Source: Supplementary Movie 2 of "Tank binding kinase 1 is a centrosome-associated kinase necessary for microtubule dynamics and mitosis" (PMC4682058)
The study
The authors ask whether the protein kinase TBK1, known mainly from innate immune signalling, has any role in cell division. They use human lung cancer and other cell lines and reduce TBK1 activity with chemical inhibitors or RNA interference.

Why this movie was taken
It is the inhibitor-treated member of a set that also has untreated H460 cells and H460 cells given a second TBK1 inhibitor, MRT67307. H460 human non-small cell lung cancer cells are grown with 0.5 µM BX795, a TBK1 inhibitor, at 37 °C and 5% CO2. Single greyscale panel of transmitted light (described as phase contrast), 20x 0.5 NA objective; no fluorescent marker. Images were taken every 5 min for 48 h, then made into a shorter representative clip; which part of the 48 h is shown, and whether every time point was kept, is not stated. No clock or scale bar is visible in the first and last frames.

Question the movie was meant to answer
How do H460 cells behave over time, particularly with respect to cell division, in the presence of the TBK1 inhibitor?

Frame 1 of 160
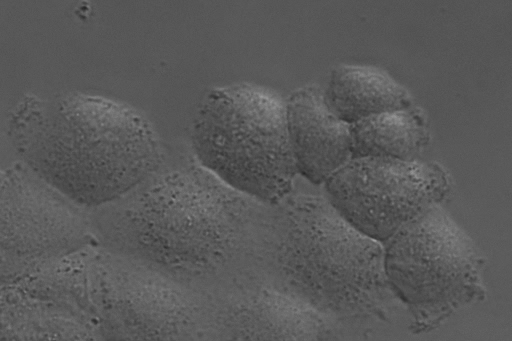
H460 cells, an epithelial-like human lung cancer line, are growing here as an adherent colony, with the cells pressed together along shared borders and the outermost ones facing open substrate. Normally such a cell grows through interphase while spread, then loosens its adhesions and rounds up for mitosis as its actomyosin cortex stiffens. A microtubule spindle aligns and separates the chromosomes, an actomyosin ring pinches the cell in two, and the daughters flatten again, in most cultured lines within an hour or two. TBK1 is best known for phosphorylating IRF3 to drive interferon responses; the experiment asks whether dividing cells need it too. BX795 also inhibits other kinases, including PDK1 and, in biochemical assays, Aurora B, so any division defect would not by itself implicate TBK1.

At this moment the colony appears to be in interphase: no cell is a smooth sphere, and neither a metaphase plate nor a cleavage furrow can be made out. The interior cells are broad and flat, with granules, probably vesicles and other organelles, scattered through their cytoplasm, while the edge cells are thicker and more domed, some with thin ruffled margins. Two small adjoining cells at the colony's tip could be recent daughters, but their division was not seen. Without a DNA marker, nuclear number and ploidy remain unknown, and drug exposure before this frame is unstated.

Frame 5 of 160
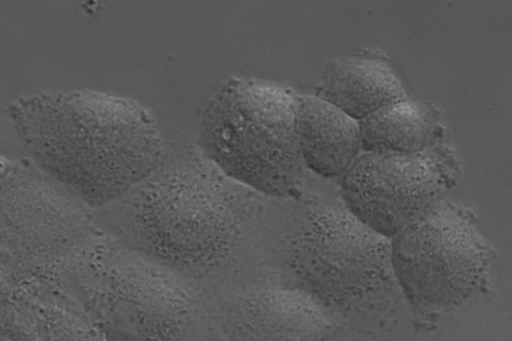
The colony stays in interphase while its edge cells remodel their margins and contacts. The cells around the tip push and fold thin ruffles toward the open substrate, on the scale of a few frames (about 20 minutes in all if no time points were dropped). Such ruffling is typically driven by Arp2/3-branched actin under Rac control, so under BX795 these cells still have active protrusive machinery.

The slender cell wedged behind the two small tip cells changes from a bent, elongated shape to a compact oval, drawing in its thin outer margin. Cortical tension and pressure from neighbours could explain this. Early mitotic rounding is possible, but the cell keeps its flat contacts and shows no condensed chromosomes.

In the large domed cell beside it, one clear vacuole becomes a small cluster, perhaps macropinosomes or swollen endolysosomes. Without an untreated comparison here, this cannot be assigned to the drug.

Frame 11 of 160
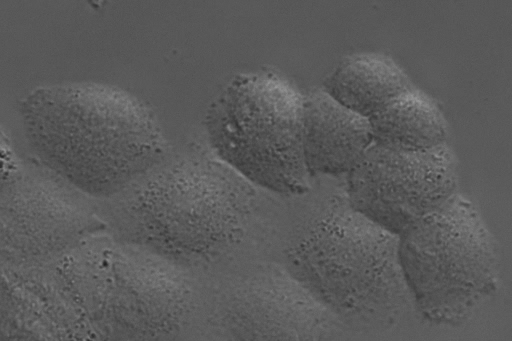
No cell enters division over these six intervals (about 30 minutes if every time point was kept); the colony's tip instead rearranges its contacts. The compact oval cell spreads into a broader, angular shape, and its lower border flattens and becomes fainter. This weakens the earlier possibility of mitotic rounding, since a cell entering mitosis would be expected to keep rounding up. Its compaction was more likely a passing shift in the balance between cortical tension and adhesion.

Where this cell meets the lower small tip cell and the larger neighbour below, a narrow cleft appears and persists. Three-cell corners concentrate tension, so the cells are probably pulling slightly apart there, although a folded membrane could look similar.

The tip cells meanwhile draw in their ruffles, leaving a smoother outer edge, so protrusion has given way to retraction there. The vacuole cluster in the large domed cell dwindles to two small vacuoles, consistent with endosomal turnover. None of this can yet be attributed to BX795.

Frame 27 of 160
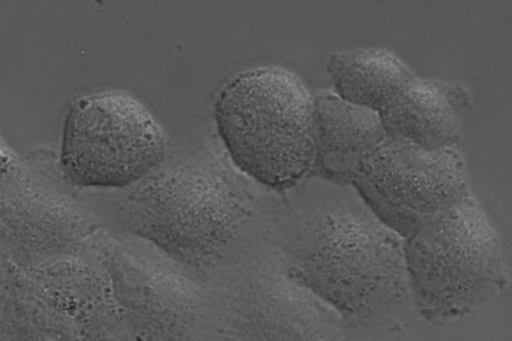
Two edge cells are now contracting and rounding up, probably to enter mitosis. The broad, lens-shaped cell facing open substrate starts to pull in its tapered ends around frame 19 and is compact and thick by frame 24. The large domed cell follows quickly, becoming a smooth oval between frames 24 and 27, within about 15 minutes if every time point was kept.

In mitotic entry, CDK1 activity promotes focal adhesion disassembly while RhoA-driven actomyosin tension and osmotic pressure round the cell. Neither cell blebs or fragments, which argues against apoptosis, but the first is still angular and no metaphase plate is visible, so contraction without mitosis remains possible. If this is mitosis, BX795 has not blocked entry; the informative stages are still to come.

The domed cell's two vacuoles merge into one, which then fades, suggesting fusion and shrinkage. At the tip, ruffling resumes and the cleft closes, so that separation was temporary.

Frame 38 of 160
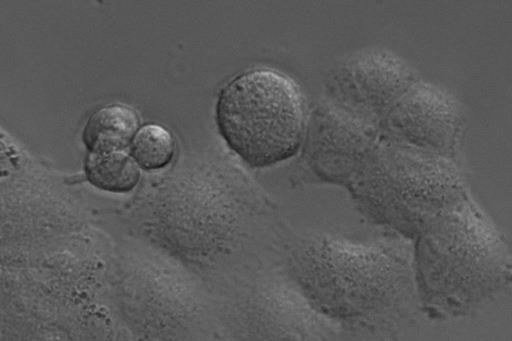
The first rounded edge cell now divides abnormally, cleaving toward three parts instead of two. It tightens slowly until about frame 35, bulges on one side at frame 36 and breaks into about four bulges at frame 37. By frame 38 one bulge has been drawn back in, and deep furrows separate two larger lobes, still broadly joined, from a smaller, nearly separate one. That is within about 10 minutes if every time point was kept. This makes mitosis by far the best reading of its earlier contraction.

A multipolar spindle, from extra centrosomes or split poles, would place a furrow-inducing RhoA zone between each pair of poles and probably explains this geometry. The bulge that vanished could be a brief anaphase bleb, or a fourth lobe whose furrow failed at once; the small lobe could also be a large bleb without chromosomes. Smooth, coordinated lobes make apoptosis less likely. Strong Aurora B inhibition would be expected to impair furrowing, so these deep furrows argue against it. One cell cannot establish a drug effect, since cancer cells sometimes divide this way untreated.

The large domed cell has rounded further, probably into mitosis, without a furrow yet.

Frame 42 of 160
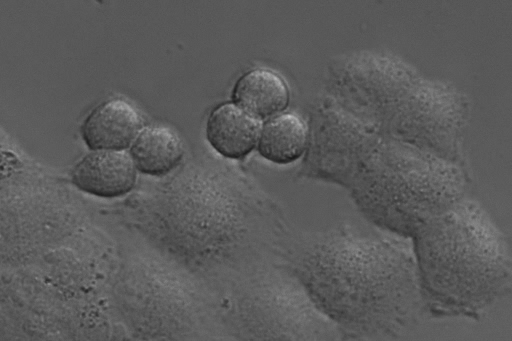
The second cell now also divides into three, so both divisions seen under BX795 are tripolar in form. The large round cell becomes slightly triangular at frame 39, furrows and blebs violently at frame 40, and settles into three smooth, similar-sized lobes by frame 42, about 15 minutes if every time point was kept. Brief blebbing is common as anaphase cells vent cortical pressure; its rapid resolution argues against apoptosis.

In the first cell, the third lobe persists and comes close in size to its sisters, which makes the earlier anaphase-bleb alternative unlikely. Its lobes are now less spherical, and one tapers toward the substrate, probably beginning to re-adhere as mitosis ends.

Three spindle poles in each cell would explain this, whether from extra centrosomes left by an earlier failed division or from split poles. Three-way segregation would usually leave daughters aneuploid. Abscission is not visible, so furrows could still regress, and two cells without a control here cannot establish a drug effect.

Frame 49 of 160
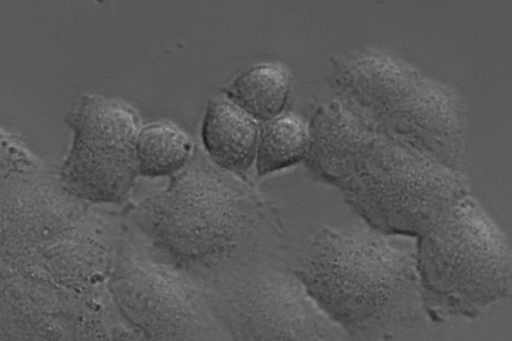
The first tripolar division is probably partly failing: two of its three lobes seem to fuse back into one cell. Their dividing line is sharp through frame 45, faint by frame 47 and gone by frame 49, leaving one continuous, flattening body with only a shallow waist, while the third lobe stays round and distinct. Furrow regression is typical when the ring fails to anchor at the midzone or chromatin blocks the cleft. Three-way furrows often lack a robust midzone between every pole pair, so three lobes can yield two cells, one probably binucleate. Nuclei are not resolved, though, and flattening daughters can hide a border, so fusion is not proven.

The second cell's three lobes remain separated by clear clefts; from about frame 47 the lower two become angular and taper toward the substrate, so mitotic exit and re-adhesion proceed under BX795. Abscission remains unconfirmed, and nothing here yet separates TBK1 inhibition from the drug's other targets or pre-existing extra centrosomes.

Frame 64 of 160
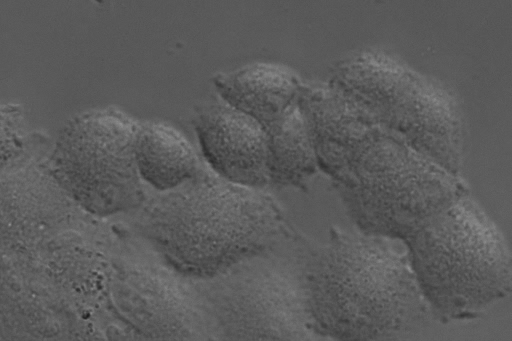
The products of both tripolar divisions are leaving mitosis, spreading and rejoining the colony rather than dying. The second cell's three daughters stay domed until about frame 57; the upper one then flattens into a lens with pointed ends, and the lower right one elongates against the neighbouring tip cells. Falling cortical tension and rebuilt integrin adhesions probably drive this. If no time points were dropped, re-spreading begins within about two hours of furrowing, so BX795 has not blocked mitotic exit or adhesion.

In the first cell, the large body remains one smooth dome with no border reappearing, which supports furrow regression, while the third lobe keeps a clear boundary. The open patch beneath them closes by frame 64 as they and the flat interior cell come into contact.

The border between the second cell's lower two daughters becomes fainter by frame 64. That could be late fusion, but flattening alone would also weaken its contrast, so three separate cells remain possible. Nuclear content is still unresolved, and no new mitosis is evident.

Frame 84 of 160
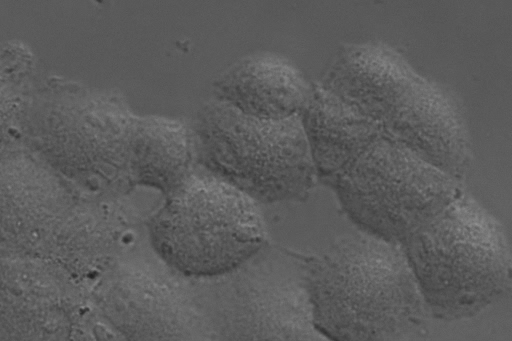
The second tripolar division now also seems to partly fail: its lower two daughters apparently fuse. A sharp cleft separates them through frame 69, but at frame 70 they form one smooth body that stays undivided to frame 84, while the upper daughter keeps its border. The faint border at frame 64 was therefore not completed fusion. Late furrow regression, nearly two and a half hours after furrowing and with no abscission to seal the daughters, would explain this; both tripolar divisions would then give two cells, one probably binucleate. The first cell's products keep flattening, and a border still separates them. As its larger body thins, a few round outlines of unequal size appear inside it from about frame 74, one with a dark, nucleolus-like spot. They are probably several nuclei, which would fit regression of a three-way division.

Meanwhile the flat interior cell beneath them contracts, slowly until frame 77 and then sharply by frame 81, pulling gaps open and leaving a thin strand, probably a retraction fibre, toward its neighbour. This is probably a third mitotic entry under BX795, although no metaphase plate or furrow is visible yet.

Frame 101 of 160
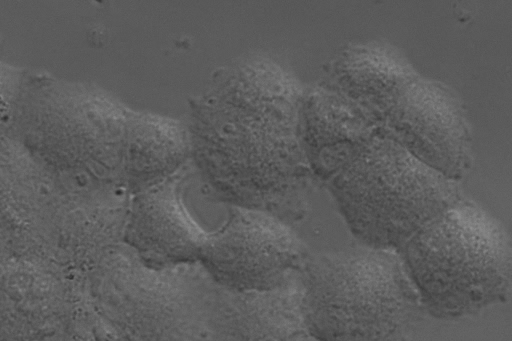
The third cell divides in two, so cytokinesis can succeed in form under BX795. It is one thick body at frame 85 and two similar spheres at frame 86, within one interval. One half bulges irregularly at frame 87 and is smooth again by frame 88, so that bulge was probably a cortical bleb rather than a third daughter. Both begin spreading by about frames 93–95, within about 45 minutes of furrowing if no time points were dropped, sooner than the second cell's tripolar products did. They still meet at a narrow contact, and their concave free edges, probably actin cables held between adhesions, frame a gap. Abscission and equal chromosome segregation cannot be judged.

The second tripolar division, meanwhile, apparently fails completely. Its upper daughter keeps a distinct border through frame 99; the border fades at frame 100, and by frame 101 the daughter forms one broad, ruffle-edged body with the already fused pair, nearly five hours after furrowing. Persistent cytoplasmic bridges could permit such late regression, although overlap could hide the border. Two round, nucleus-like outlines, at least one with a dark nucleolus-like spot, already show in the fused pair by about frame 97, so the reunited cell is probably multinucleate. A border remains between the first cell's products.

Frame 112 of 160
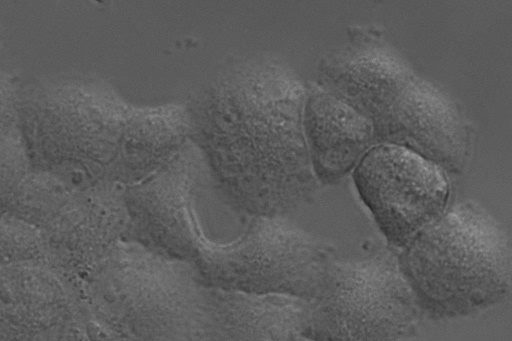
A fourth cell is now contracting, probably to enter mitosis under BX795. This is the tip-region neighbour lying between the wedged cell and the domed cell at the colony's lower flank. It begins to compact around frames 105–107 and rises into a thick, sharply outlined dome by frames 110–112, within about 35 minutes if no time points were dropped. Its end nearest the wedged cell pulls back, while its other end stays tapered against the domed cell, so adhesion release looks uneven. It neither blebs nor fragments, but with no clear metaphase plate or furrow, contraction without division remains possible.

On the far side of the colony, a cell mostly outside the field rises into domed bodies at frames 109–110, with a dark cleft between them, and flattens again by about frame 112. This is probably another division, but its number of daughters cannot be counted.

The second cell's reunited body stays broad and undivided, which strengthens the case for complete cytokinesis failure. The third cell's two daughters keep flattening around their gap, and their narrow contact broadens until the border between them is hard to follow. Flattening and re-formed adhesion could explain this, so it does not yet show that this bipolar division is also regressing.

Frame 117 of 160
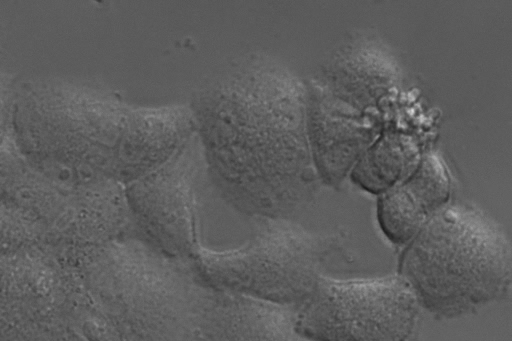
The fourth cell divides into four, confirming that its contraction was mitotic and adding a third multipolar division under BX795. One thick dome at frame 112 becomes four similar-sized spheres by frame 113; untreated H460 cells in the companion movie can also finish furrowing within one interval, so the speed itself is not abnormal. Four spindle poles would best explain this, from duplicated centrosomes after an earlier failed division or from split poles, and the daughters would probably be aneuploid. The upper lobe then slides over the left one, and their border is hard to follow by frame 117. This could be overlap or early furrow regression.

The lower small tip cell, which had not rounded for mitosis, abruptly collapses between frames 115 and 116 into a shrunken, grape-like cluster of blebs, which persists at frame 117. This is probably apoptosis, in which caspase-cleaved ROCK1 typically drives actomyosin blebbing. The four lobes remain, so the cluster is not one of them. One death cannot be attributed to the drug.

Across the gap, an interior cell draws in to a thick, straight free edge at frames 116–117, possibly beginning mitotic rounding.

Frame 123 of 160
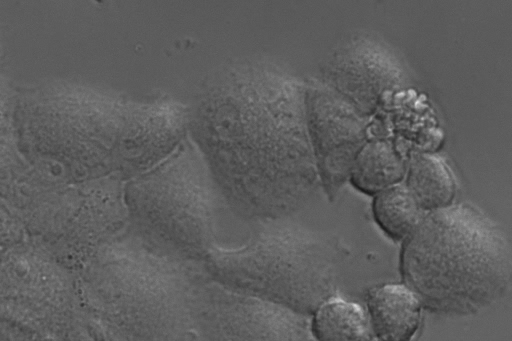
A fifth cell divides under BX795. This interior cell, bordering the far side of the gap, is already contracted into a thick, straight-edged body at frame 118, stays so through frame 122 and is two similar spheres at frame 123. It therefore spends about half an hour contracted before furrowing, if no time points were dropped, and cleaves within one interval, as the third cell did. The visible pair suggests a second bipolar division, although the cell is partly outside the field, so a third lobe could be hidden.

The fourth cell's four lobes now read as three smooth, round bodies. The overlapping upper and left lobes appear as one sphere from frame 118, while clefts around the others sharpen by frame 120. Early furrow regression would explain this, and the slightly larger merged sphere fits, but the missing lobe could lie underneath or behind the dying cell.

That cell keeps blebbing as its cluster tightens, and this persistence, unlike brief anaphase blebbing, supports apoptosis. The second cell's reunited body remains undivided.

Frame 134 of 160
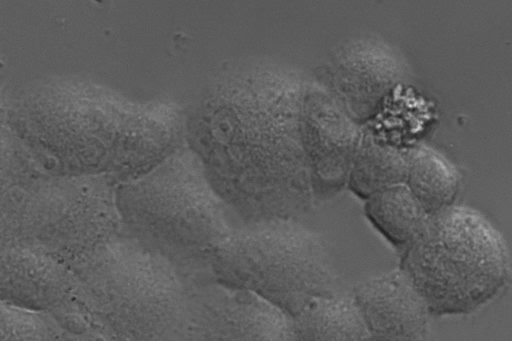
The fifth cell's daughters leave mitosis quickly, while the fourth cell's products re-adhere more slowly. The fifth cell's spheres bleb at frame 124, start flattening by frame 125 and are both spread by frame 134, still separated by a border, so bipolar mitotic exit again proceeds under BX795. The fourth cell's three bodies keep clear borders but become less spherical. Where the upper-left and lower ones face the gap, their edges straighten, probably as cortical actin tightens between new adhesions. The merged body stays single, which supports early furrow regression.

A sixth cell, partly outside the field on the far side of the colony, thickens by frame 126. A band crosses it at frame 127, and by frame 128 it is two bodies with a sharp cleft that persists as they flatten, so it probably divided, though further lobes could be hidden.

The domed flank cell withdraws its ruffled margin and becomes a smooth, sharply outlined dome by frame 134, possibly entering mitosis; no plate or furrow is visible. The dying cell first throws out longer blebs, then condenses into a finer, tighter cluster, consistent with late apoptosis.

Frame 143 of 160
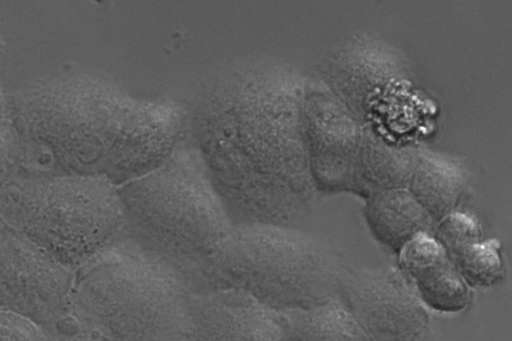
The domed flank cell completes mitotic rounding and then divides into four, the fourth clearly multipolar division seen under BX795. It tightens into a nearly smooth sphere by frames 139–141 and is still one body at frame 142, which confirms the suspected mitotic entry; at frame 143, one interval later, clefts separate four lobes. Two lobes remain broadly joined and another carries a small bleb, so furrowing is recent and could still regress. Four spindle poles would best explain the geometry. The cell's large size before division suggests doubled chromosome and centrosome numbers from an earlier failed division, but its ploidy is unknown.

The fourth cell's three bodies keep spreading. The outermost grows angular, thin-edged corners by frame 139, while the one facing the gap stays rounder; the border between the upper two fades by frame 143, probably through flattening, with fusion unproven. The dying cell remains a blebbed cluster, its rim blebs now coarser, with no sign of recovery.

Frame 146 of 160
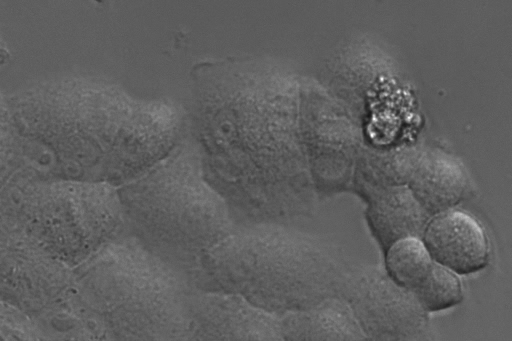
The flank cell's four-way division partly fails: the two outer lobes fuse into one cell. Clefts separate all four lobes at frame 144, but by frame 145 the outer pair is a single large, smooth dome, which stays undivided at frame 146. Its size and lack of any internal border make overlap an unlikely explanation. With no abscission to seal the lobes, the furrow between them probably lost its contractile ring or midzone anchor and relaxed, so this body may be binucleate. Recoil of a young furrow within one 5-minute interval is fast but possible while the lobes are still broadly connected.

The other two lobes remain distinct, although the border between them softens by frame 146. The lower one is already angular and flattening, so mitotic exit is under way. The same four-to-three sequence makes early regression a more convincing reading of the fourth cell's missing lobe.

The dying cell's blebs shift to one side of a compact core, as its remains rearrange without recovery. The second cell's reunited body extends a thin ruffle, so that cell stays motile after failed cytokinesis.

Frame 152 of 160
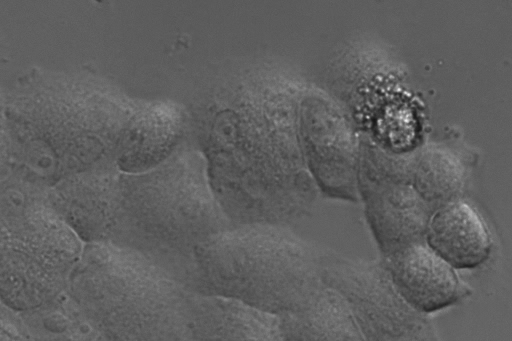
The flank cell's four-way division regresses further, leaving only two cells. Its remaining separate lobes still have a softened border at frame 146, lose most of it by 147 and form one smooth body from 148, while the outer fused body stays distinct. Each product comes from two lobes, so both may be binucleate, though nuclei are unresolved. Furrow loss without abscission is again the likeliest explanation.

A granular interior cell on the far side of the colony contracts by frames 147–148 and divides by 149 into at least two domed bodies, which flatten by 152 with a border between them. Two is the likelier number, but a third lobe may lie beneath the lower one.

By frames 151–152, two cells become thicker and sharply bordered, perhaps from cortical tension or early mitotic entry. One is the narrow, wedged cell beside the dying one. The other is the smaller product of the first tripolar division: its border with its larger sister, hard to follow since about frame 118, is sharp again, so these two most likely never fused. The dying cell's blebs loosen around its core and small particles appear nearby, consistent with apoptotic fragmentation.

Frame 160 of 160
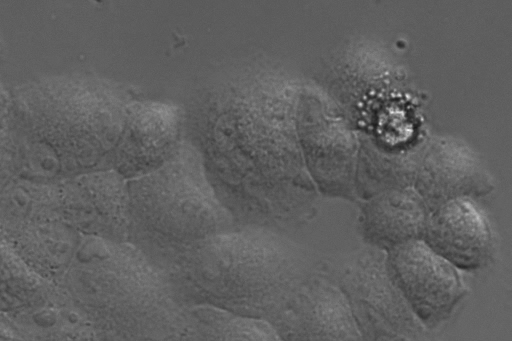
The colony ends the movie re-spreading, with no new division over these eight intervals. The narrow cell beside the dying one flattens and its border softens. The first tripolar division's smaller product also flattens, but it keeps a border with its larger sister at frame 160. Their earlier thickening was therefore probably passing cortical tension, not mitotic entry, and that division has left two cells. The larger sister still holds several round, nucleus-like outlines, one with a dark spot.

The flank cell's two fused products stay undivided and distinct, and the lower one extends a thin margin as it re-adheres. The fourth cell's upper two bodies again show a border, which weakens the suggestion that they had fused. The body facing the gap shortens and rounds from about frame 155, probably as tension along its free edge overcomes adhesion. The dying cell loses some blebs around a compact core, consistent with fragmentation.

Under BX795, these cells have entered mitosis, furrowed and re-spread, but four divisions were multipolar and their furrows often regressed. At least one division was clearly bipolar. Pre-existing centrosome amplification, failed cytokinesis or spindle-pole splitting could all explain this. Attributing it to TBK1 needs counted comparisons with untreated, MRT67307-treated and knockdown cells, plus DNA and centrosome markers.

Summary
H460 cells normally divide by loosening their adhesions, rounding, separating chromosomes on a two-poled spindle and cleaving once. Under BX795, cells here still enter mitosis, furrow and re-spread, but often cleave into too many parts. Times assume 5 minutes per frame; no isolated gap in the sequence was detected, but regular thinning of the original series cannot be excluded. Two edge cells round by frame 27 (about 2 h) and divide into three by frames 38 and 42 (about 3–3.5 h). Their lobes then partly rejoin: two of the first cell's by frame 49, leaving two cells that stay separate to the end, and two of the second's at frame 70, with the second apparently one body by frame 101 (about 8 h). A third cell divides in two at frame 86 (about 7 h). Later cells divide into four at frames 113 and 143 (about 9 and 12 h), and the second of these falls back to two bodies by frame 148. Unstable multipolar furrows that relax before abscission would explain this. One non-rounded cell dies, probably by apoptosis, from frame 116.

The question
The movie answers partly. With BX795 present, H460 cells enter and leave mitosis, but at least four divisions are multipolar (frames 38, 42, 113 and 143), and furrow regression is common (frames 49, 70, 101, 118 and 145–148). Division in two remains possible: it is clear at frames 86–90 and likely at frame 123. So this movie shows abnormal mitosis and cytokinesis rather than a block to mitotic entry. In the untreated companion movie, at least six cells each divide into two, with no furrow regression evident by its end. In the MRT67307 companion, a rounded cell breaks into several lobes, returns to one body and re-spreads undivided. That agreement favours a drug effect, though the clips were selected and hold few cells. It does not prove TBK1 is responsible, since BX795 has other targets and prior exposure is unstated. In later work, HeLa cells lacking TBK1 also showed multipolar cytokinesis and more multinucleated cells (PMC10702366). Spindles, centrosomes and chromosomes are not visible here, so multipolarity is inferred from furrow geometry.

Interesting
1. The second cell's products apparently rejoin in steps, the last nearly five hours after furrowing. Long-lived cytoplasmic bridges might permit this, although overlap could mimic it. Fibre-treated lung cancer and epithelial cells regress 4–16 h into cytokinesis (PMC4891019), so such delay has precedent. I am moderately confident. A membrane marker, a midbody marker and photoactivated cytoplasmic GFP would test it.

2. The flank cell's four lobes rejoin pairwise into two cells, each possibly binucleate. This could restore cell number while scrambling chromosomes and keeping extra centrosomes, priming further multipolar divisions. The fusion is fairly convincing; its consequences are speculative. H2B and centrin reporters, with lineages followed through the next mitosis, would test them.

3. The first cell's large product contains several rounded outlines of unequal size from about frame 74 to the end, one with a dark, nucleolus-like spot, and the second cell's reunited body shows similar ones from about frame 97. Their persistence for hours makes multiple or lobed nuclei from unequal segregation and furrow regression likelier than vacuoles. My confidence is moderate. A live DNA dye with lamin staining and chromosome-specific FISH would test this and reveal aneuploidy.

